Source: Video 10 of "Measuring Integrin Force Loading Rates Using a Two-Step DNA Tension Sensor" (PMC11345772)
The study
The authors build a DNA probe carrying the integrin ligand cRGD, fix it sparsely to glass, and image single probes under living NIH-3T3 mouse fibroblasts. A hairpin in the probe opens above about 4.7 pN and its two strands shear apart above about 47 pN; each change has its own fluorescence signal.

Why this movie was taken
It is one of a set mapping detected shearing events for individual cells. The grey image is reflection interference contrast microscopy (RICM), which shows the contact between cell and glass. Red circles are added by automated analysis of the probe fluorescence (not shown) and mark shearing events; they seem to stay on screen, with "Count" as running total. Axes are probably pixels; no scale bar. The black margins probably come from image alignment. Cells had spread for 25 min before filming. The stated rate is one image per 10 s, but only frame numbers (1 to 185) are printed, so the movie's exact timing is unsure.

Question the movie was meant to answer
Where and when are shearing events detected relative to the cell?

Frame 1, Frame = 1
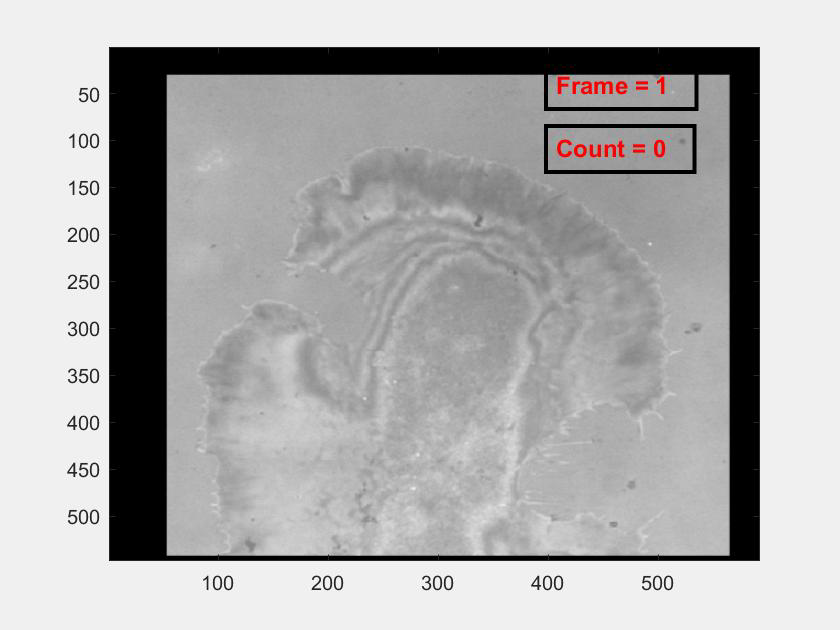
This NIH-3T3 fibroblast is gripping a surface through integrins, transmembrane receptors that link outside ligand to the actin cytoskeleton. In fibroblasts generally, actin polymerisation pushes the leading edge outward while rearward actin flow and myosin II contraction pull on integrins through adaptors such as talin and vinculin. Here some integrins can bind cRGD on sparse DNA probes: a pull above about 4.7 pN opens the hairpin, and one above about 47 pN can shear the strands apart. The movie asks where and when those strongest pulls are detected.

After 25 min of spreading, the cell is already well spread and no longer round. It extends a broad, thin, fan-shaped lamella and a second lobe beside it, separated by a cleft, and continues beyond the field. The dark band behind the fan's convex margin suggests membrane close to the glass, probably a lamellipodium. Curved fringes around the central body mark changing membrane height, probably where the thin lamella thickens, although reflections from the upper membrane may contribute. Along the concave flank, thin fibres remain attached to the glass, probably retraction fibres from an edge that has pulled back.

The count is zero, so no shearing has been registered yet; adhesion and weaker forces may already be present.

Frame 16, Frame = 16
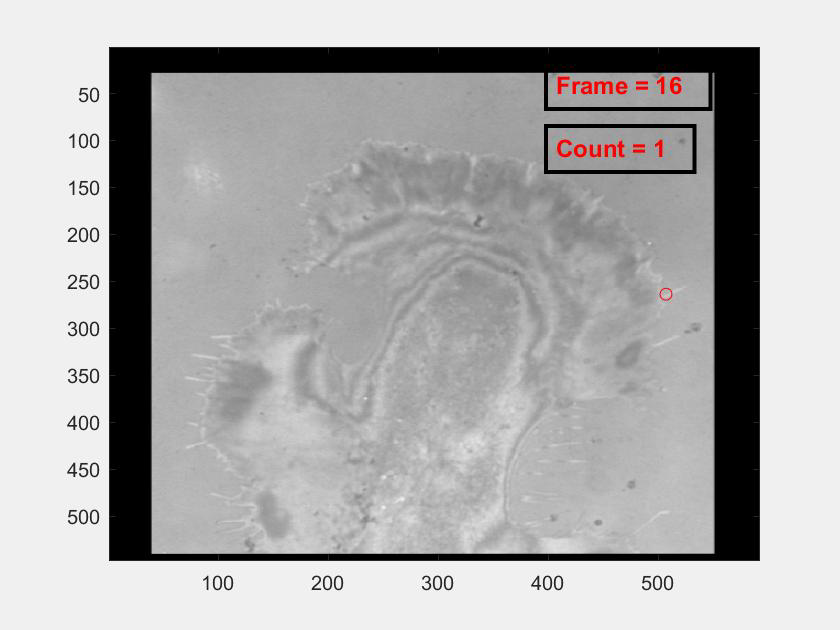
The fibroblast is redistributing its adhesion: the fan's convex front inches forward while its side edges pull in, and the first shearing event is registered on one of those sides. At the front, the lamellipodium develops radial streaks and a more ragged margin, probably ruffles or actin ribs. The flank below the fan smooths into a concave arc, and both the fan's outer corner and the second lobe withdraw, leaving thin fibres on the glass. These are probably retraction fibres held by remaining adhesions, which supports the earlier reading, while actomyosin contraction draws the edge inward.

The count stays at zero through frame 13 and reaches one by frame 16. The marked site lies at or just outside the fan's lateral edge, beside one such fibre, so an integrin there probably bore a strong pull as the edge withdrew. One event cannot establish a pattern, and sparse probes sample few integrins.

Dark patches strengthen and change within both lobes, suggesting shifts in membrane height or lamella thickness; RICM alone cannot distinguish these.

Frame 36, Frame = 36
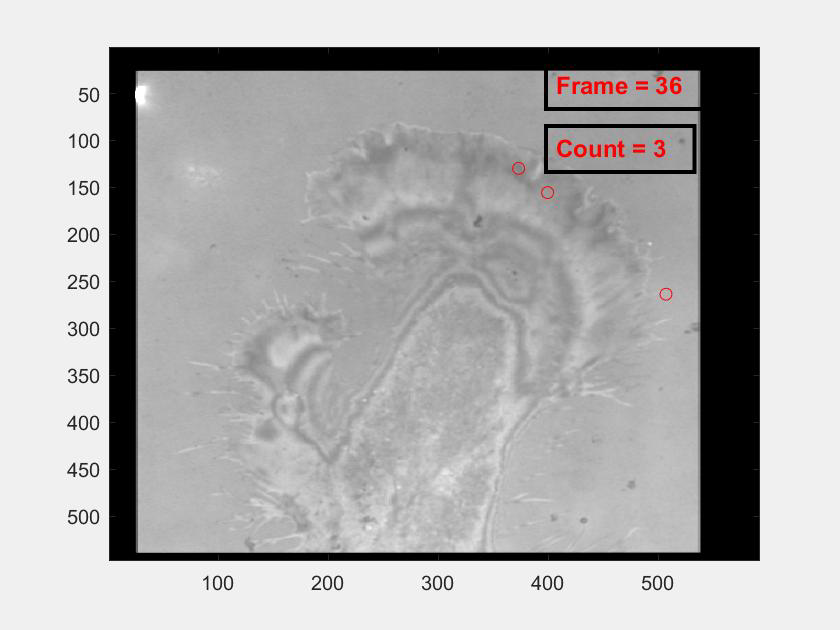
The fibroblast keeps pushing its front forward while withdrawing its flanks, and strong integrin pulls are now detected beneath the advancing side. The count reaches two by frame 19 and three between frames 33 and 36. Both new sites lie just inside the fan's convex margin, near each other, where actin polymerisation and retrograde flow probably load young adhesions through a talin clutch. Shearing is therefore not confined to withdrawing edges, although three events cannot establish a preference. The first site now lies clearly outside the cell because the fan's lateral edge has moved inward since that event.

The fan's rear margin peels back into a deepening cleft and leaves fibres on the glass, as do its opposite corner and the second lobe. That lobe shrinks and its dark patch gives way to curved fringes, so its membrane is probably lifting or thickening. No shearing is marked there, so withdrawal can proceed without detected shearing; adhesions may release at lower force or miss the sparse probes.

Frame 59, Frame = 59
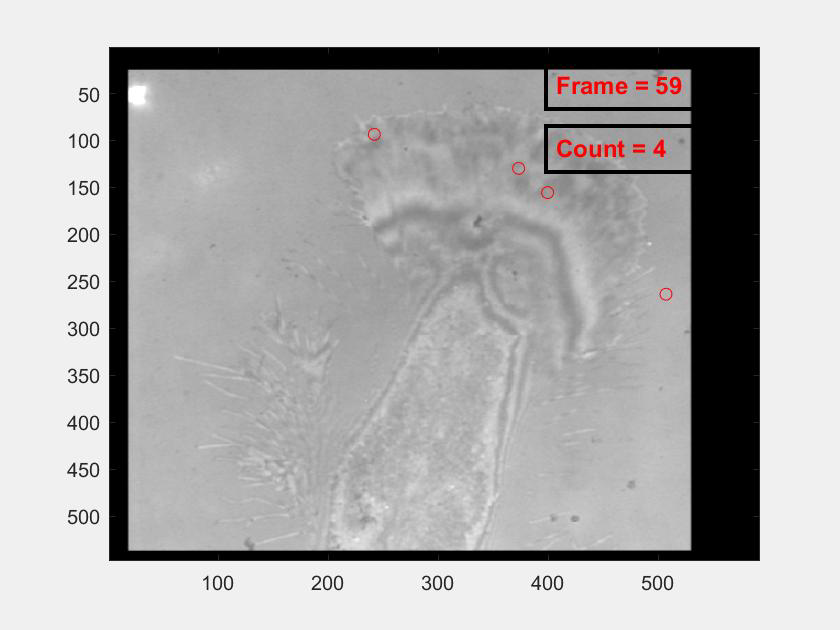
The fibroblast is consolidating from two lobes into one dominant front. The second lobe collapses progressively, its curved fringes shrinking until only a small fringed remnant and a dense brush of fibres remain on the glass beside a straighter, narrower cell body. Actomyosin contraction probably pulls its membrane in faster than all its adhesions can release. The fan's rear corners also retreat, leaving more fibres, while its convex front creeps forward, probably by continued actin polymerisation. The dark band behind the lamella becomes bolder and more continuous, suggesting a sharper height transition toward the body.

The fourth shearing event is registered at frame 48, just inside the front margin near the fan's corner on the side of the collapsed lobe. Three of four sites therefore lie near the advancing margin. No shearing is marked beneath the lobe even as it withdraws almost completely, strengthening the point that retraction need not produce detected shearing. Four events and sparse probes still cannot establish a frontal preference.

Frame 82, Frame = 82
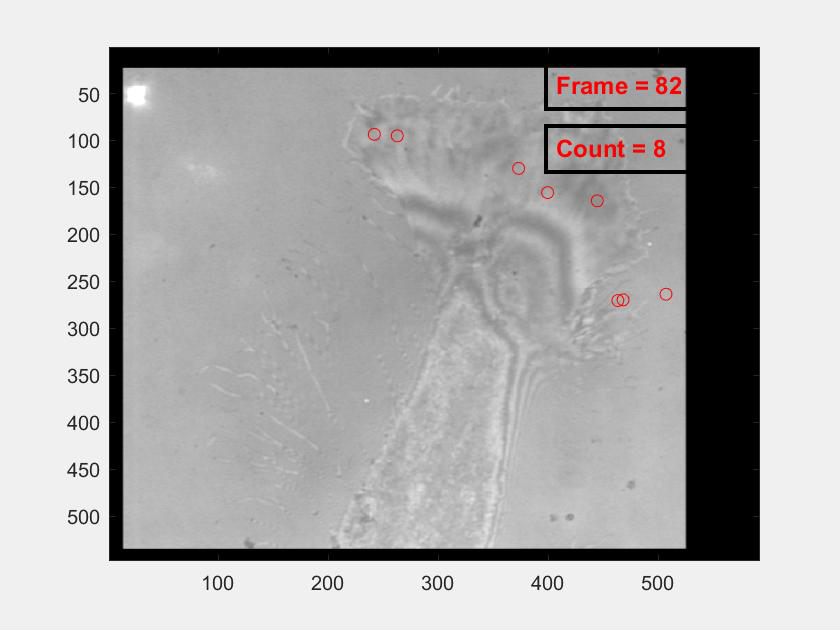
The fibroblast's front reaches its furthest extent while one of its flanks collapses. The smooth front margin advances until about frame 76, then stalls and by frame 82 slips slightly back, leaving the first short spikes beyond it; rearward actin movement has probably caught up with polymerisation. The fan's rear outer corner first holds among ragged projections, then buckles between frames 74 and 82 into a tangle of folds and fibres as the dark band beside it shortens. Actomyosin contraction probably pulls this corner in against adhesions that release late.

The count doubles to eight. One site appears at the ragged flank at frame 66 and one beneath the broad lamella at frame 67. Another joins the earlier site near the front corner at frame 72, and at frame 79 one overlaps the flank site as the edge withdraws. That pair suggests repeated strong pulling at one adhesion region, though a duplicate detection is possible. Five sites now lie under the fan and three along this flank, weakening the hint of frontal preference.

The collapsed lobe's brush thins, its fibre coverage falling by almost half, to a sparser set of strands, some long and some bent. No shearing is marked there, so many fibres probably detach or retract under loads the sparse probes do not report.

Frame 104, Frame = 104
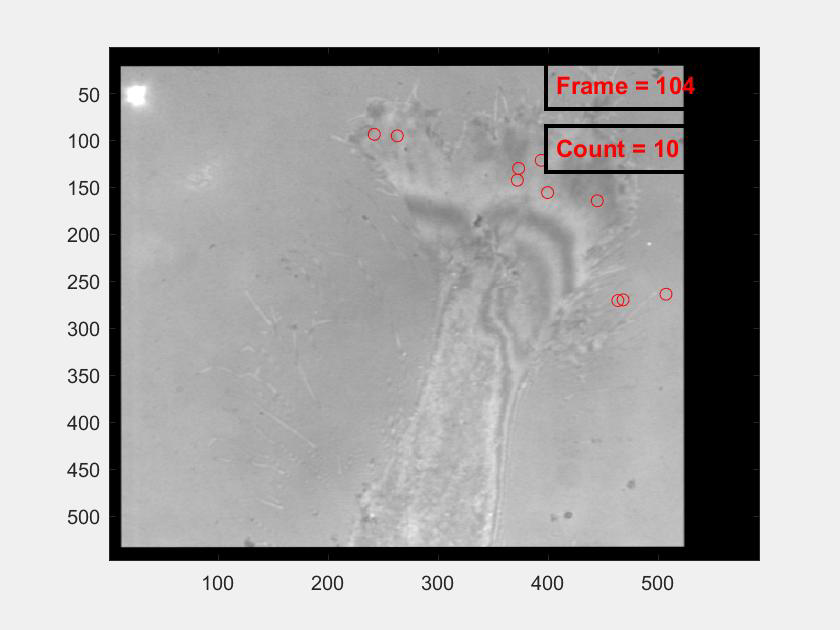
The fibroblast's front gives way at its middle first. Between about frames 84 and 92 the margin there drops back into a deep notch, while the corner beside the collapsed lobe and the stretch on the notch's other side largely hold. Actomyosin pulling and retrograde flow probably now outpace actin polymerisation locally rather than along the whole front. Most spikes in the middle stand where the margin recedes from their tips, so they are more likely retraction fibres. At the corner, spikes reach beyond any earlier edge by frame 98, so those are probably new filopodia. The outer flank also withdraws, fraying into longer fibres, and the trailing body narrows as its side facing the collapsed lobe moves inward.

The count reaches nine at frame 87 and ten at frame 94. Both new sites lie beneath the lamella, behind the margin and close to earlier sites, one almost touching its neighbour. Integrins there probably bear strong pulls as adhesions resist rearward actin movement; the clustering hints at a persistent adhesion zone, but the events are few. Seven sites now mark the fan and three the flank, restoring a modest bias toward the fan. The fraying flank gains no new event, again separating visible retraction from detected shearing.

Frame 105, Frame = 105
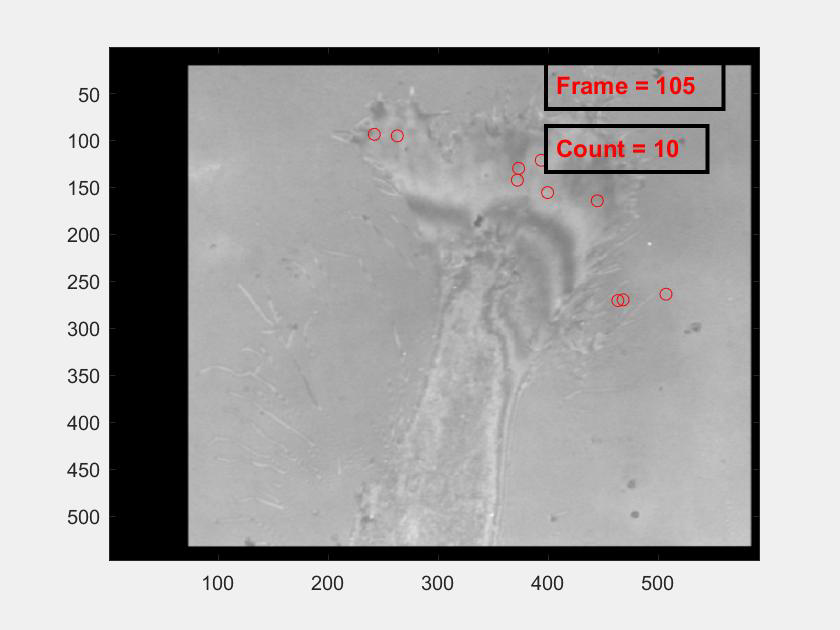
The fibroblast keeps essentially the same stance between these consecutive frames: its notched front, frayed outer flank and narrow trailing body stay in place relative to the ten marked sites. The image borders jump sideways while the cell does not, so the view was probably re-centred and realigned, which is not migration. The cell's fine texture changes somewhat more than between other neighbouring frames, most in the central body, so a small refocus or a short pause probably came with the re-centring. The count remains ten, with no new shearing registered.

Where the second lobe collapsed, much the same sparse set of strands persists, some bent or wavy, a little crisper than before. One long straight strand turns from bright to dark, which in RICM suggests that its height above the glass changed, although refocusing could contribute. The wavy strands probably carry little tension, which would fit the absence of detected shearing there, although sparse probes could also have missed it.

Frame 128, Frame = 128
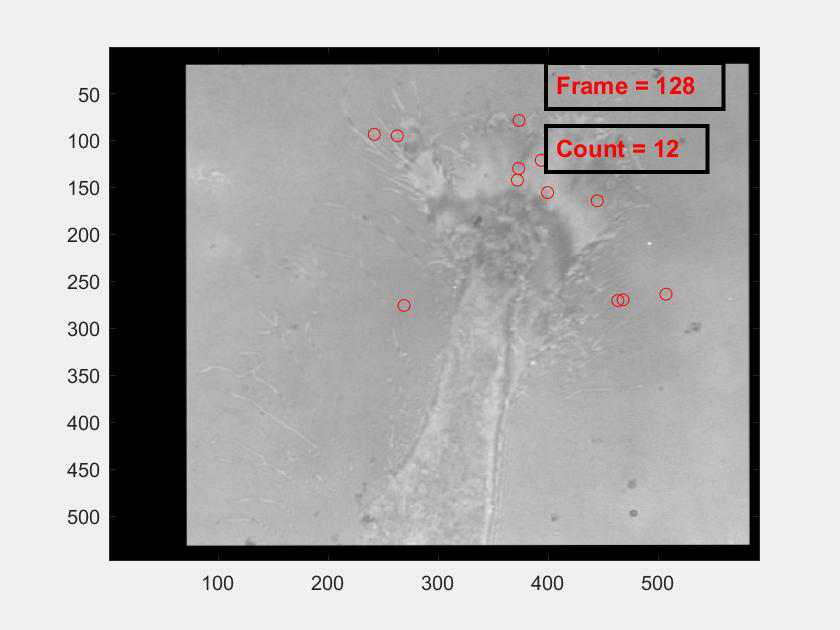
The fibroblast's front now retracts outright, led by the fan corner beside the collapsed lobe. This corner frays gradually, then withdraws fastest toward the end, leaving long fibres radiating back to its former position. The stretch on the other side of the notch behaves differently: part of its margin creeps slightly forward until about frame 115 before it too recedes, so protrusion and retraction coexist along one front. Actomyosin contraction probably draws the lamella into the body while remaining adhesions hold the fibres. The central body becomes coarsely mottled as its curved fringes break up, suggesting that the contracting cell thickens or folds, although RICM cannot separate this from changing membrane height. The trailing body also narrows further.

The eleventh event appears at frame 110 at the ragged front margin, near this still-active stretch. The twelfth, at frame 125, lies well outside the main body, near a faint strand beside its withdrawn flank. A residual fibre may have transmitted that load, but a delayed or false detection is possible. The two front-corner sites now lie among fibres at or outside the lamella's edge, showing again that marked sites record past pulls, not present contact.

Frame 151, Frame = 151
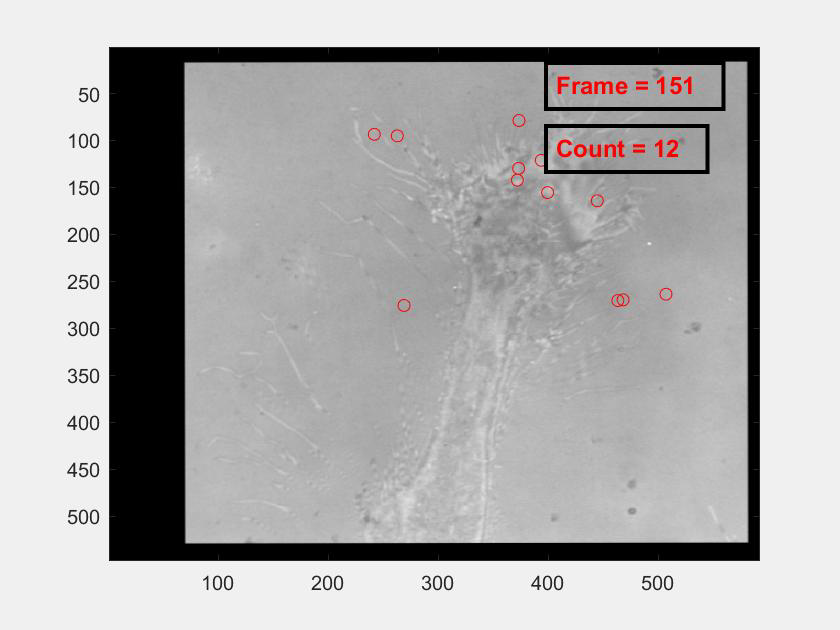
The fibroblast is now dismantling its broad front: the corner beside the collapsed lobe folds into the body first, the central lamella follows, and only a small smooth patch survives at the outer corner. The dark band breaks up and mottling spreads almost to the remaining margin, fitting a contracting, thickening or folding cell. Remaining adhesions still tether long fibres at the former corner, one now curved. The trailing body also narrows, more clearly late in the interval, leaving a speckled strip along its side facing the collapsed lobe, probably short fibres or membrane remnants. Actomyosin contraction probably drives this withdrawal, with little new protrusion opposing it.

The count stays at twelve despite this extensive retraction, the strongest evidence yet that withdrawal need not bring detected shearing. Adhesions may release at lower force, while shrinking contact leaves fewer intact probes to engage; probe bleaching could also reduce detection. Most marked sites now lie outside the smooth lamella or among fibres.

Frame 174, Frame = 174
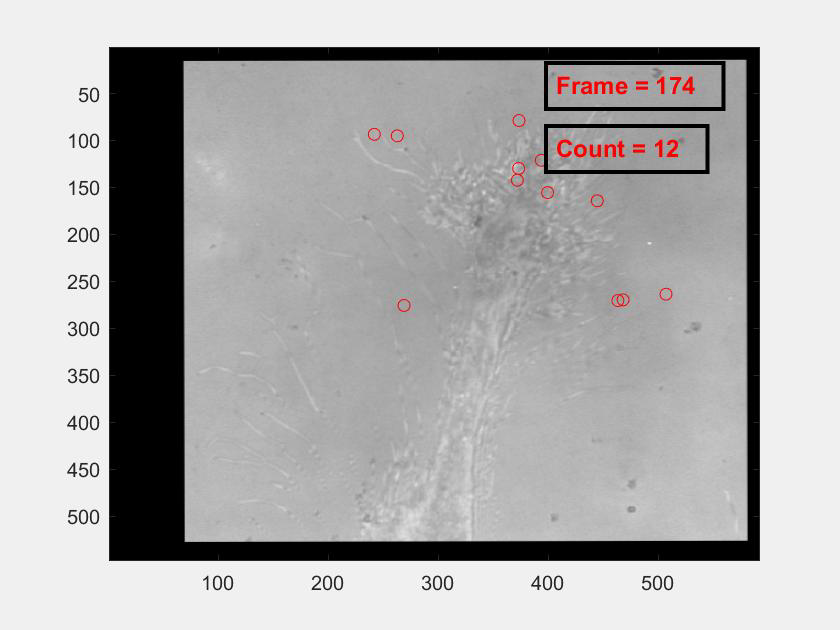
The fibroblast has now lost the last recognisable piece of its broad lamella. The smooth patch at the outer corner shrinks through frame 159 and is gone by frame 163, replaced by the short, speckled strands that already covered the rest of the front. The front therefore no longer shows a continuous thin sheet against the glass. Contraction has probably reduced it to folded membrane and many small tethers, although RICM cannot show how much cell remains above them.

The trailing body narrows more gradually. Its smooth core thins and speckle spreads along both sides, probably as withdrawing edges leave short fibres behind. A long curved fibre still anchors the former front corner, so some adhesions outlast the lamella. The cell may be reversing direction or rounding up, perhaps from light stress; its out-of-view portion would be needed to tell.

The count remains twelve, extending the separation between retraction and detected shearing, with the same caveats about probe loss.

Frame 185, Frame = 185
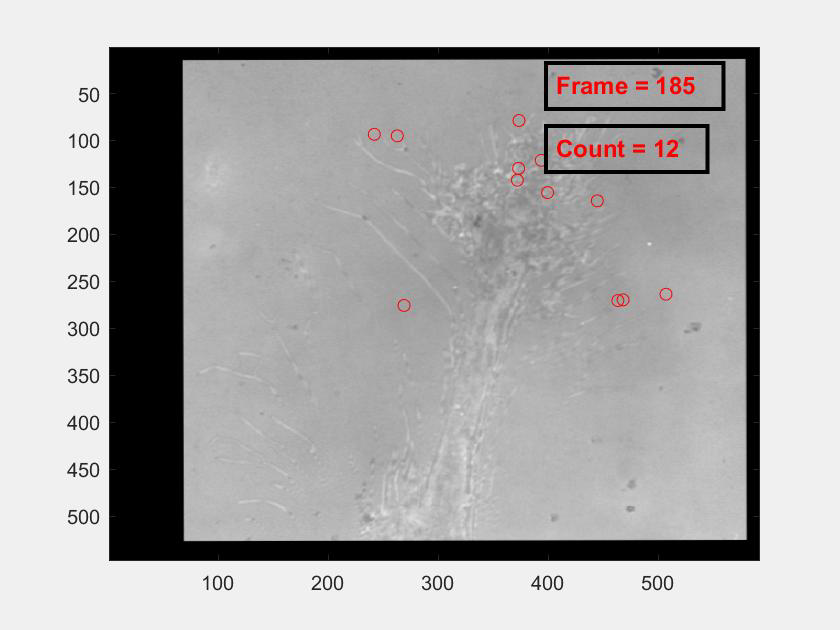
The fibroblast keeps contracting without re-extending a front: the trailing body's remaining smooth core narrows and breaks into strands, while the former fan stays a mottled, tethered mass. Tethers on the side facing the collapsed lobe seem to come under tension. The curved fibre at the front corner straightens, and by frame 179 a long, nearly straight fibre links the trailing body to a distant point on the glass. Short segments already lay along its path, so it was probably pulled taut or brought nearer the glass rather than newly grown.

No shearing is registered even here, and the count ends at twelve. Eight sites mark the fan and three its outer flank, with one beside the opposite flank. All were registered by frame 128, mostly while the fan was spread. Strong pulls were thus detected mainly beneath or near the lamella, not throughout retraction, although few events, sparse probes and possible probe loss limit that conclusion.

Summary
This NIH-3T3 fibroblast grips cRGD-coated probes through integrins, which probably couple to actin by a talin clutch. Polymerising actin likely pushes the front outward while retrograde flow and myosin II pull inward, and a pull above about 47 pN can shear a probe. At frame 1 the cell has a broad fan-shaped lamella and a second lobe. By frame 59 the second lobe has collapsed almost entirely into fibres and the fan has become the dominant front. The front advances until about frame 76, stalls by frame 82, and opens a central notch between about frames 84 and 92, while part of the margin beyond the notch still creeps forward until about frame 115. The fan's corner retracts by frame 128, the central lamella folds by frame 151, and the last smooth patch is gone by frame 163. By frame 185 the front is a mottled, tethered mass on a narrow trailing body. Shearing events are marked at frames 16, 18, 35, 48, 66, 67, 72, 79, 87, 94, 110 and 125, then stop. At the stated rate, filming spans about 31 minutes, but this is unsure.

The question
Partly answered. Eight of twelve events mark the fan, from its front margin to farther back under the lamella, and three mark its outer flank, the first at or just outside the edge (frame 16). The twelfth lies outside the cell body beside the opposite flank (frame 125). Detection runs from frame 16 to 125, mostly while the fan is spread; four events are added between frames 66 and 79. None is marked at the collapsing second lobe or during the fan's final collapse (frames 128 to 185). Another cell of the study (#7) gains five events in 386 frames, four at its margin and one on a fibre outside its body. Sites stay on screen, so position must be judged at first appearance. Twelve events, sparse probes, an out-of-view cell portion, unseen fluorescence and possible probe loss prevent firm frontal or temporal preferences.

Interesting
First, large retractions occur without marked shearing, at the second lobe by frame 59 and the front after frame 128. The study reports that only a small subset of integrins pulling above about 5 pN ramp on to 47 pN, so adhesions may release below shearing force. Its reported median loading rate of 1.3 pN/s (PMC11950791) would take about half a minute from opening to shearing, so a short-lived bond could let go first. Intact probes may also be missing. I am sure of the mismatch, unsure of the cause. Imaging paxillin with hairpin opening, and counting intact probes, would test this.

Second, several sites form close pairs, notably at the flank at frame 79 and under the lamella at frame 87. Persistent adhesions may shear neighbouring probes, but duplicates or chance are possible; confidence is low. Comparing sites with vinculin and randomised probe positions would help.

Third, the second lobe's brush thins by almost half between frames 59 and 82, yet some fibres remain through frame 185, while a long fibre lies straight beside the trailing body from about frame 179. Retraction fibres are known to be anchored by integrins and often break off from migrating cells (PMC10920918), so some may be slack or severed remnants and others load-bearing tethers. Persistence is clear; tension is a guess. A membrane dye would show continuity, and laser cutting would show recoil.

